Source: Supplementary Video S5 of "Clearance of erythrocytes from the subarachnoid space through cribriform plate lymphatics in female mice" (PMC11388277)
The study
The authors infuse a mouse's own fluorescently labelled, washed red blood cells (RBCs) into the cerebrospinal fluid at the cisterna magna of anaesthetised female reporter mice, and ask by which routes, and how fast, the cells leave the subarachnoid space.

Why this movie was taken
The ear skin was imaged intermittently for up to 60 min after infusion to check the systemic circulation. This recording is from a living Prox1-EGFP mouse, 25 min after infusion. Green: EGFP in skin lymphatics, plus tissue autofluorescence. Magenta/pink: DiD, the membrane dye on the infused RBCs. Blood vessels are unlabelled and appear as dark streaks against the green; the white dashed lines outline the vessel. The movie opens on the green view with the outline; the magenta view carries a clock (seconds.milliseconds), reading 17.181 s in the last frame. Scale bar 100 µm.

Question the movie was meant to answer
Is any DiD-labelled RBC signal detectable in the ear's blood vessels at this time after infusion and, if so, how much, where, and does it move?

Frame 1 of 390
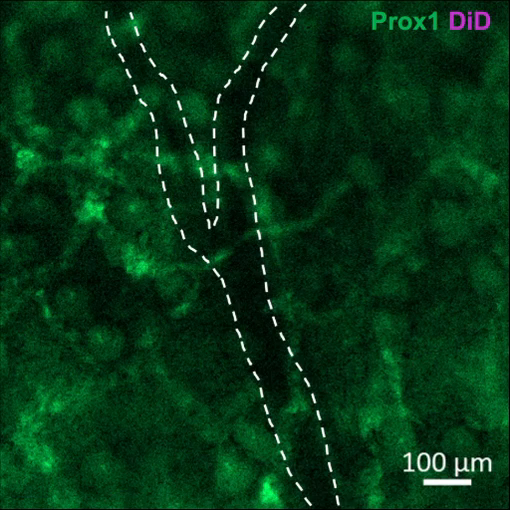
This is the ear skin of a living mouse, where a blood vessel perfuses the dermis and blind-ended lymphatics drain its tissue fluid. Lymphatic endothelial cells switch on Prox1 and so carry EGFP; blood endothelium largely does not. The outlined vessel, two branches meeting in a trunk roughly 70-80 µm wide, shows up as a dark streak because blood carries no green fluorophore and haemoglobin absorbs light. Its calibre and Y-shape would suit a collecting vein, but an artery dividing looks the same until flow direction is known.

Around it, the brighter patches and the fine strands crossing the vessel are probably lymphatics lying at another depth, while the hazy round spots are more likely autofluorescent hair follicles or glands.

The ear is far from the infusion site, so it serves as a sampling window on the systemic circulation. An infused RBC can appear in this lumen only after leaving the cerebrospinal fluid, by lymphatics that empty into the great veins or by a more direct venous route, and then passing through heart and lungs. Finding one would show arrival, not the route taken.

At 25 minutes the vessel is in place, but this view shows only anatomy: without the DiD channel, neither labelled cells nor flow can be judged yet.

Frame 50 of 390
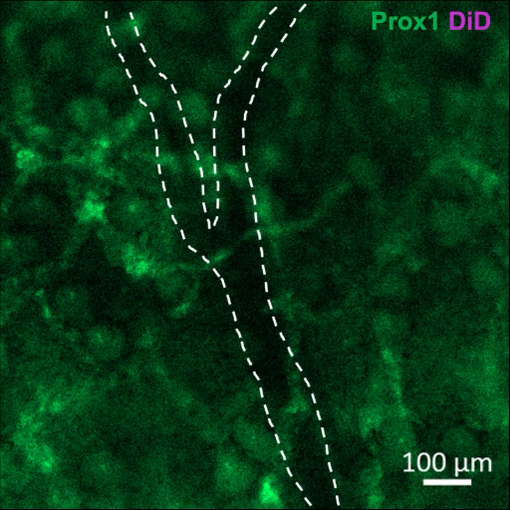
The ear skin shows no visible change over this interval: the EGFP-bearing patches, the strand crossing the vessel and the dark lumen all keep their shape, position and brightness. With no clock running and even the fine grain seeming to repeat, this is probably one image held on screen, so the stillness says nothing about vessel tone, lymphatic contraction or whether blood is moving.

The dark lumen does not mean an empty vessel either. Native RBCs have no EGFP, so a stream of them would look as dark as a column of stalled ones. DiD emits in the far red, so infused RBCs could be present without registering in the Prox1-EGFP view. The outline therefore marks only where to look; whether labelled cells have reached the ear circulation, and whether they move, remains open until the DiD signal is shown.

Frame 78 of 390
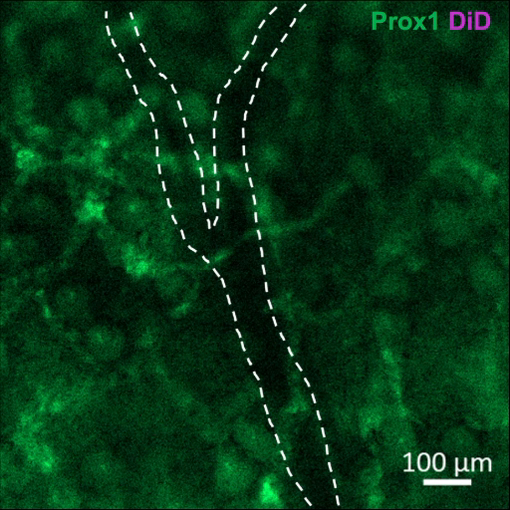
The ear skin again shows no change: the Prox1-EGFP lymphatic patches, the strand crossing the vessel and the dark lumen within its outline match the previous view down to the grain. In living skin, breathing and pulse usually cause at least slight shifts, so this strengthens the earlier reading that a single image is being held. It cannot be taken as evidence of a quiescent vessel or stalled blood.

No DiD signal is visible in the lumen, but that is not yet a negative result, because the DiD view has not been shown. Whether infused RBCs have reached the ear by 25 minutes, and whether they move, is still untested.

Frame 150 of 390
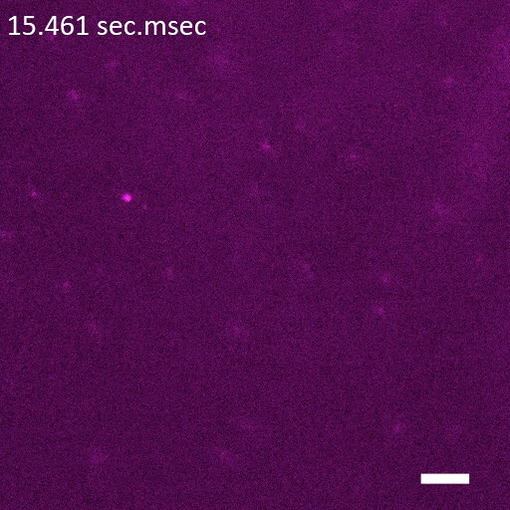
At this instant, 25 minutes after infusion, the outlined ear vessel carries no clear labelled cell. The two views appear to share one field to within about 20 µm, because the fixed spots of the DiD view tend to sit on the hazy round structures seen earlier in the skin. Within the outlined lumen no bright punctum and no vessel-shaped band rises above background, which argues against a dense stream of labelled RBCs, though not against rare cells passing between exposures or too deep or dim to detect.

The one compact bright spot lies in the dermis roughly 80 µm outside the nearer branch. It could be an infused RBC in an unseen capillary, but it too falls on a hazy round structure, so far-red autofluorescence from a hair follicle or gland is at least as likely. The fainter, scattered spots also mostly lie outside the vessel and probably belong to skin structures.

Movement is the better test: a flowing RBC should shift or streak along the vessel axis, whereas skin autofluorescence should stay put. One DiD view cannot distinguish them.

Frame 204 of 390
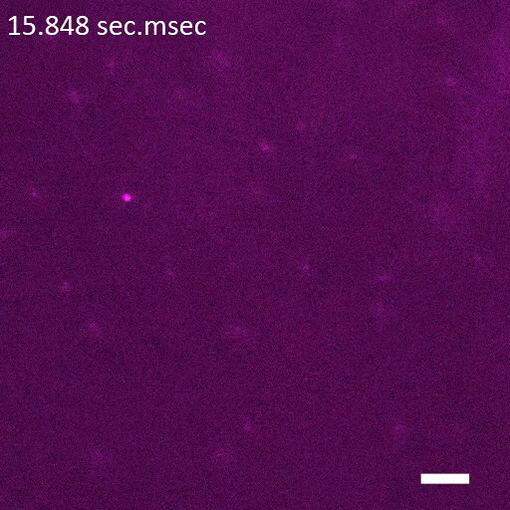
Over these 0.39 s, no labelled RBC visibly passes through the outlined ear vessel. Its lumen stays at background in the DiD view, and no spot or streak advances along it. Blood in small skin vessels typically moves at a fraction of a millimetre to a few millimetres per second, so a carried cell should travel tens to hundreds of micrometres in this time.

The compact bright spot outside the vessel stays within a micrometre or two, which rules out a freely flowing RBC. Autofluorescence from a hair follicle or gland is now the better explanation, although a labelled cell lodged in a capillary would look equally still. The fainter spots also keep their places, and their flicker is no greater than the noise between exposures, as expected of fixed skin structures.

Unlabelled blood could still be flowing unseen. This brief sample argues against abundant labelled cells in the ear circulation, but a rare one could arrive before or after it.

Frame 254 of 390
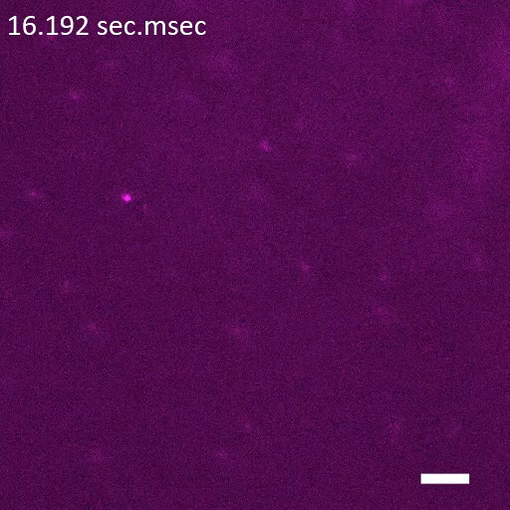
The ear circulation still delivers no visible DiD-labelled RBC: over another 0.34 s no spot or streak advances along the outlined vessel's course, bringing the DiD sampling to about 0.7 s. Exposures come roughly every 43 ms, so a cell moving at 1 mm/s would advance about 43 µm between them and take about a second to cross this 1-mm field. Such a cell should appear in several successive exposures, although one moving much faster could smear into the background.

The compact bright spot outside the vessel stays fixed. An anaesthetised mouse's heart usually beats several times per second, so this interval probably spans two or three beats, and a cell loose in a perfused capillary should have shifted. Fixed autofluorescence or a firmly lodged cell remains possible. A faint spot just beside it brightens, but was dimly present at the same place in earlier exposures, so it looks like flicker rather than an arriving cell.

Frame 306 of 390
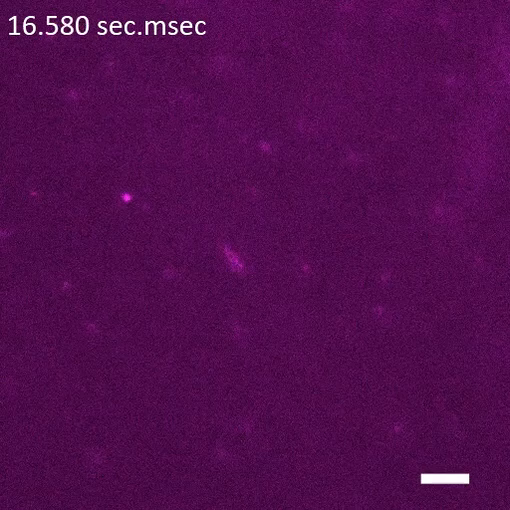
A DiD-labelled RBC, or a small cluster, now flows up the ear vessel, the first sign of infused cells reaching the systemic blood by 25 minutes. It enters at the trunk's far end at 16.493 s as a broad, blurred patch, lies within the trunk's length at 16.536 s as a faint smear roughly 120 µm long, and reaches the fork at 16.580 s as a brighter streak of about 70 µm. These steps correspond to about 7 and then 6 mm/s. An RBC is only about 6 µm across, so the length is best explained by movement during each exposure, and the blurred width by scatter and defocus; the cell seems to rise toward the focal plane as it travels.

The cell approaches the fork from the trunk, so blood here runs toward the branches, as in an arteriole rather than a collecting vein. One caveat is position: in the trunk the cell tracks along one wall, and at the field's edge it lies some 30 µm beyond the outline. Imperfect alignment of the views could explain that, but so could a second vessel alongside; arterioles and venules often run in parallel in the mouse ear [PMC4059650].

The compact bright spot stays put, supporting its reading as fixed. Labelled cells look rare rather than absent; the route they took remains open.

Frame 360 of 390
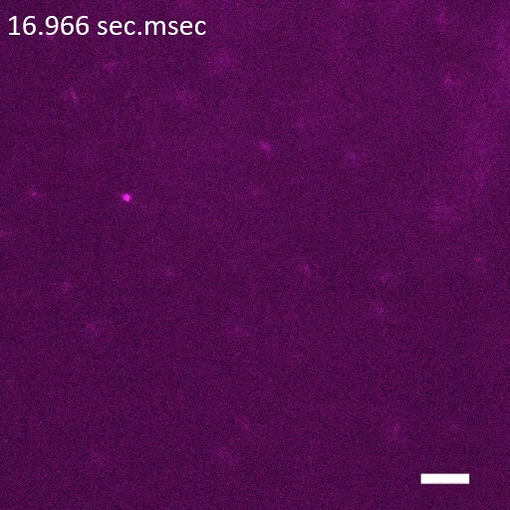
Flowing blood carries the DiD-labelled RBC, or small cluster, through the fork and into the branch beside the fixed bright spot, along one smooth course that leaves the field after 16.752 s. With its entry through the trunk, this makes the flow diverging, which favours an arteriole. Such a cell has already passed through the heart and lungs, so infused cells have reached systemic blood by 25 minutes.

The cell covers about 170 µm in the first 42 ms (4 mm/s), then moves at about 2.8 and finally 2.4 mm/s, well below its 6-7 mm/s in the trunk. Its streak shortens in step, as expected if each exposure lasts roughly 10-15 ms, so the slowing is real and not a timing artefact.

Slowing could reflect the pulse ebbing, a smaller share of flow in this branch, or a position nearer the wall. In mouse cortex, arteriolar flow is faster than venular flow and strongly pulsatile [PMC9191662]; a single passage lasting about a quarter of a second cannot separate time from place.

No other cell follows through 16.966 s, so arrivals look sparse. The bright spot stayed put while blood flowed nearby, so it is fixed tissue or a lodged cell.

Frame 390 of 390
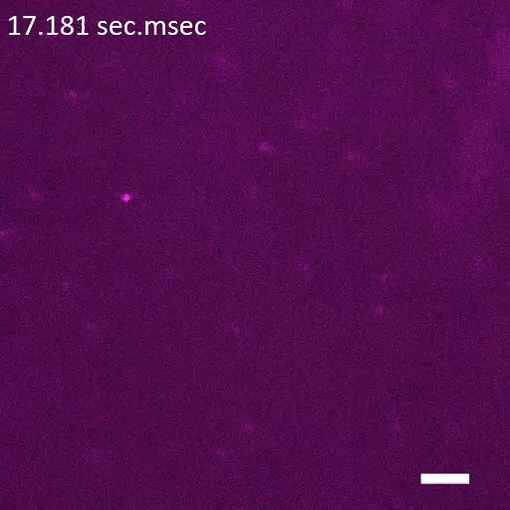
No further DiD-labelled RBC crosses the ear vessel in the last 0.21 s. Its course is back at background, and the cell that passed left nothing adhering behind it. The compact bright spot and fainter skin spots keep their places, varying little more than exposure noise.

The DiD view thus shows one labelled cell or cluster in about 1.7 s. If the lumen is about 75 µm wide and blood averages 3-6 mm/s, in line with the speeds of the tracked cell, then 100,000 or more native RBCs pass each second, and labelled cells are probably of the order of one in a few hundred thousand, as might be expected when part of a small infusion is diluted in the whole blood volume. That is only a rough guess: one event fixes no rate, some cells may escape detection, and the clock's late start suggests an excerpt chosen for this passage.

At 25 minutes, then, infused RBCs are sparse but moving in systemic blood. Their exit route, and whether arrival is increasing, cannot be read from the ear here.

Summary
In this Prox1-EGFP mouse, the ear skin is a sampling window on systemic blood. An RBC infused into cerebrospinal fluid can appear in the outlined dermal vessel only after leaving the subarachnoid space and passing through heart and lungs. The opening view is a held image. It shows EGFP-bearing lymphatic patches beside a dark, blood-filled vessel that forks, but says nothing about flow.

In the DiD view, from 15.461 to 16.450 s, the lumen stays at background and no labelled cell passes. At 16.493 s a DiD-labelled RBC, or small cluster, enters along the trunk, smears across it at about 6-7 mm/s, and reaches the fork at 16.580 s. Flowing blood carries it into the branch beside the fixed bright spot, at about 4 mm/s and then 2.8-2.4 mm/s, and it leaves the field after 16.752 s. Nothing follows through 17.181 s. The bright spot and fainter skin spots never travel.

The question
Yes: DiD-labelled signal is detectable in the ear vessel 25 minutes after infusion, it is scarce, and it moves. One labelled object passes in about 1.7 s, from trunk to branch, visible in seven successive exposures from 16.493 to 16.752 s and clearest from frame 306 on. Frames 150-254 and 360-390 show the lumen otherwise at background, with no cell left adhering. The contrast with the same study's ear recording directly after intravenous injection (Video S1) is strong: there labelled cells fill the vessel in a continuous stream.

The movie clearly answers presence and movement, and answers amount only partly. One event, probably in a selected excerpt, gives no reliable rate, and deep, dim or very fast cells may be missed. The two views share one field to within about 20 µm, judged from skin structures visible in both. The exit route, first arrival and any trend cannot be judged.

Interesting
The vessel carrying the cell is probably an arteriole: the cell runs from trunk into branch, as in diverging flow, and its 6-7 mm/s in the trunk is fast. Confidence is moderate, because in the trunk the cell tracks along one wall and lies slightly beyond the outline at the field's edge, so it could travel in an arteriole paired with the dark vessel; such pairs occur in the mouse ear [PMC4059650]. Arterial-wall labelling or tracking many labelled cells would test it.

The cell slows by more than half between trunk and branch, and its motion streak shortens in step, so the change is real. It could reflect the ebbing pulse, unequal sharing of flow between branches, or drift toward the wall. Confidence in the cause is low, since this is one cell over a few exposures. Faster imaging with an electrocardiogram and many cells would separate these.

The bright spot stays fixed while blood flows nearby. It and most fainter spots appear to lie on hazy round skin structures, so autofluorescence from a follicle or gland seems likelier than a lodged RBC or a phagocyte that has taken up DiD. Confidence is moderate, because this spot is far brighter than its neighbours, and its total signal is comparable to the moving cell's. Imaging the same site before infusion, plus spectral imaging and RBC and macrophage antibodies, would decide. The same antibodies could check that the moving object is an intact RBC, which DiD alone does not prove.

